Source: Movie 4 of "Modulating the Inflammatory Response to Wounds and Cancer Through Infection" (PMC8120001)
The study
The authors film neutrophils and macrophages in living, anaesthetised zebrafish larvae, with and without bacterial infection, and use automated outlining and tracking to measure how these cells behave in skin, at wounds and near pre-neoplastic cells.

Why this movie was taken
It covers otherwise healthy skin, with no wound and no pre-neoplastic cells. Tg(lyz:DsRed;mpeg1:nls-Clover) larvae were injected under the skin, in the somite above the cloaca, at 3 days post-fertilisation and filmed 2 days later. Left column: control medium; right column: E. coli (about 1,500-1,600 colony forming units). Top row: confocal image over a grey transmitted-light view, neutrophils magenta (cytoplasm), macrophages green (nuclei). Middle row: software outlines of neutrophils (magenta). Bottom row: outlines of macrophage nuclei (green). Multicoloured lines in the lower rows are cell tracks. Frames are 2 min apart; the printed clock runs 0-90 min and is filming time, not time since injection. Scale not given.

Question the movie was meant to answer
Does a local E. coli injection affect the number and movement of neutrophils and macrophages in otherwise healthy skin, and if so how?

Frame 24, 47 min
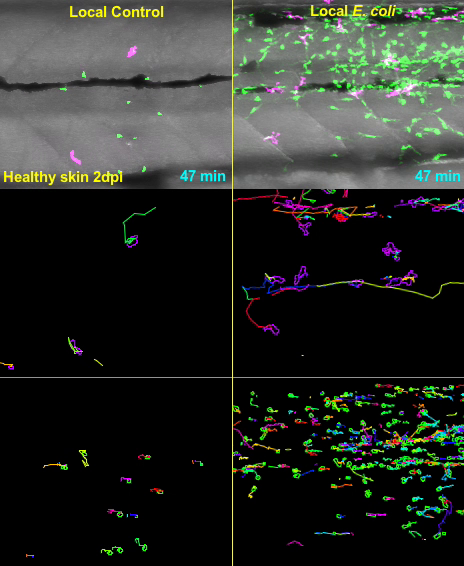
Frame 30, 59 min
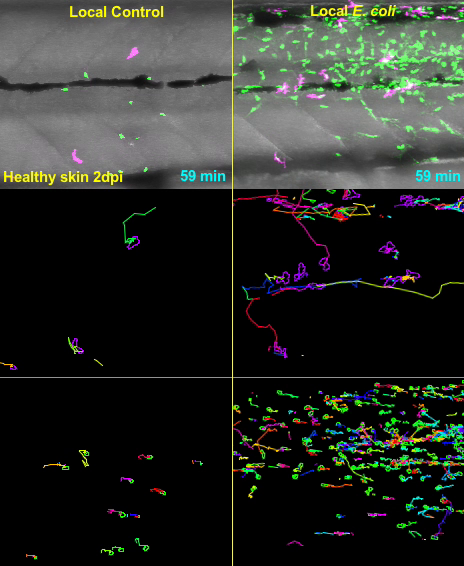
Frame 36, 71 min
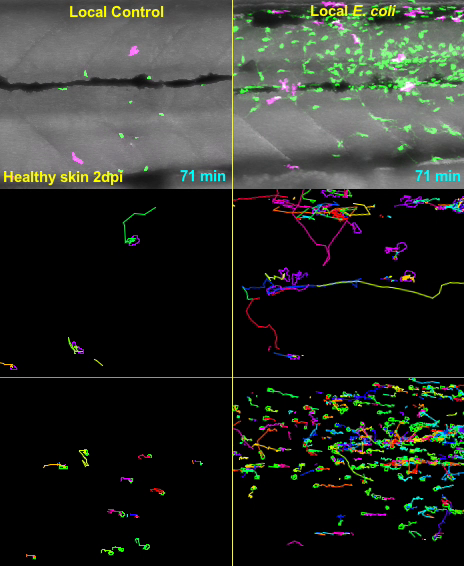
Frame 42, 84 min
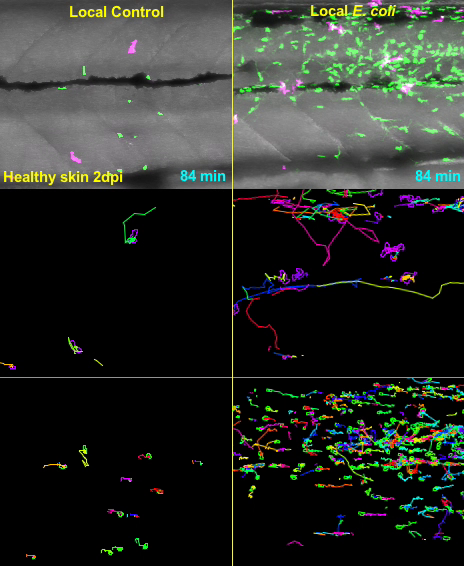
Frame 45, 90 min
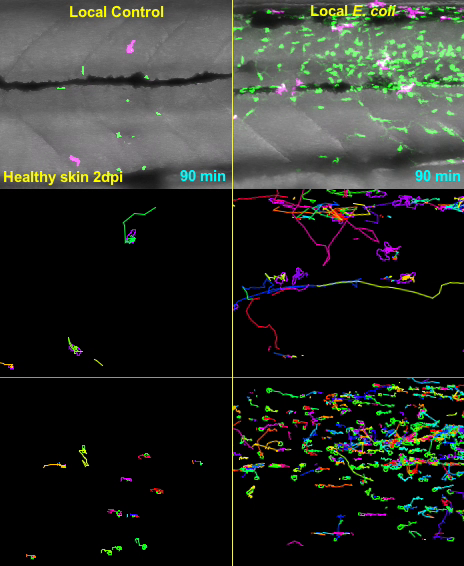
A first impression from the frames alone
Roaming neutrophils repeatedly turn back just short of other neutrophils. Frames: the midline runner slows and contracts short of the midline cluster at about 45-47 min, then crawls back. The dorsal newcomer turns back just short of the midline neutrophils at 59-61 min and again just short of the dorsal cluster at about 77 min. So three reversals by two cells happen close to, but apparently not on, seated neutrophils. The notes take these as evidence against a strong attractant. Inference: they could show something more active, such as short-range repulsion, chemokine-receptor desensitisation at high ligand, or macrophages shielding the clusters. Established knowledge: receptor desensitisation limits neutrophil swarms, and resident macrophages can cloak small damage sites. Against this, an earlier runner passes beside the midline cluster at about 20 min and neutrophils touch at 22 and 34 min, so chance or tissue barriers remain possible.

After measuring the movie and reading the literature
Neutrophil U-turns near neighbours: real, not clearly special
Two roaming immune cells in one infected fish make three U-turns within sight of other neutrophils, but one cell later slides right past such neighbours, and three turns are too few to show that the neighbours cause them.

What could not be tested comes first: depth is lost in projection, there is one infected larva of this kind, and no receptor, ligand or macrophage cytoplasm is visible. With three turns, even real repulsion would probably be missed (power 0.03 in simulation; planted repulsion in this movie gives p=0.09).

Two days after local E. coli injection, a few neutrophils roam this flank while others sit still. The reader saw two roamers turn near seated cells and suggested repulsion, desensitisation or shielding. All three turns are real, but only one of three is clearly just short of a cluster. The midline runner reverses at 49 min, about 35 um from its nearest neighbour (scale from Fig. S3H). The dorsal newcomer turns at 57-59 min, nearest to the moving runner rather than the seated pair, and at 77 min about 10 um from the dorsal cluster.

The two cells disagree. The runner's turn is only its 17th nearest of 24 frames, and on its return it slides beside the left pair and goes on. The newcomer's 77-min turn, and another at 69 min beside a dorsal cell, are at its two nearest of 19 frames. Among hand-followed cells, two close approaches passed on and two turned. Rotated and reflected tracks give equal or closer turns with P=0.58 for the runner and 0.23 for the newcomer, or 0.11 when the extra turn is added after the fact.

Other movies do not rescue the idea. Moving cells reverse no more often toward a neighbour than away in this movie (0/3 versus 3/9) or in the E. coli panels without Video 2 (0/5 versus 4/11). Crowded Video 2 leans the other way (30/86 versus 20/81, p=0.10), but its links are unreliable.

The best reading is exploratory back-and-forth movement in crowded tissue, about 70%. Tissue lines may contribute: the runner follows the pigment stripe and reverses where a macrophage-lined line meets it, and the newcomer first turns just above the stripe; this is inferred.

The paper prints both paths in Fig. S3H' and reports speed and directionality, but the passages read do not discuss the turns. The nearest opened work shows Cxcr2-driven bidirectional motion of zebrafish wound neutrophils (PMC6856356); dispersal from wounds fits diffusion better than repulsion (PMC3413999), and known desensitisation arrests swarming cells (PMC9038224). What is left is one cell turning twice near neighbours, too little for a mechanism.

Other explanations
1) Tissue barriers or tracks (30-40% that they contribute; overlaps the best explanation). For: the runner follows the ventral edge of the pigment stripe and reverses at x about 355-365, where an oblique macrophage-lined line meets it; the newcomer first turns just above the stripe. Against: the earlier runner crossed x=360 freely, and nothing visible lies at the f39 turn. Inferred.
2) Neutrophil-neutrophil avoidance (about 6%). For: newcomer f35 and f39 turns, Video 2 lean. Against: 2 of 4 close approaches pass on; no significant excess.
3) Receptor desensitisation (about 5%). Known at swarms as arrest or dispersal after arrival; no receptor or ligand readout here.
4) Macrophage shielding (about 3%). Macrophage nuclei are dense throughout the dorsal and midline flank, so nearness does not discriminate; cytoplasm is unlabelled.
5) Different depths: untestable in projections; could make both gaps and close passes only apparent.
6) Identity error (about 5%): possible exchange with the dorsal neutrophil at f34-36; the authors' own tracks draw one continuous V-shaped path.

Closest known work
Nearest: PMC6856356 (opened): zebrafish wound neutrophils; Cxcr1 is desensitised as cells cluster and Cxcr2 drives bidirectional, dispersive motion. Same: back-and-forth motion around clusters. Differs: wound setting, receptor imaging, not turns at a distance from single seated cells. What is left as new: only that two of one cell's turns lay within about 10 um of other neutrophils in infected unwounded skin.
PMC3413999 (opened): dispersal from a tail wound is better described as diffusion than as fugetaxis.
PMC9038224 (opened): GRK2 desensitisation arrests mouse swarms; macrophage cloaking.
PMC7372224 (opened): exploratory patrolling switches to LTB4 swarming at zebrafish wounds.
PMC8298094 (abstract only): swarms form around a pioneer neutrophil.

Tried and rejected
Drift or splice as the cause. Automatic tracks in the main movie for the named cells: only 35-36 usable steps, 5 reversals, some merge artefacts, so cells were followed by hand from segmented centroids. Excess reversals at gap 0-8 px in Video 2 (51/115): probably link swaps, not proven; 19/50 when heading to the neighbour. A lower-flank runner's 2-px gap at f19 is probably its own fragment (a 16-pixel blob) and was not counted as an approach. Simulated turn-distance test: power 0.03 at n=3, 0.42 at n=30. My first version called the newcomer's f35 approach evidence against repulsion; it ends in a turn, so it is now counted for it.

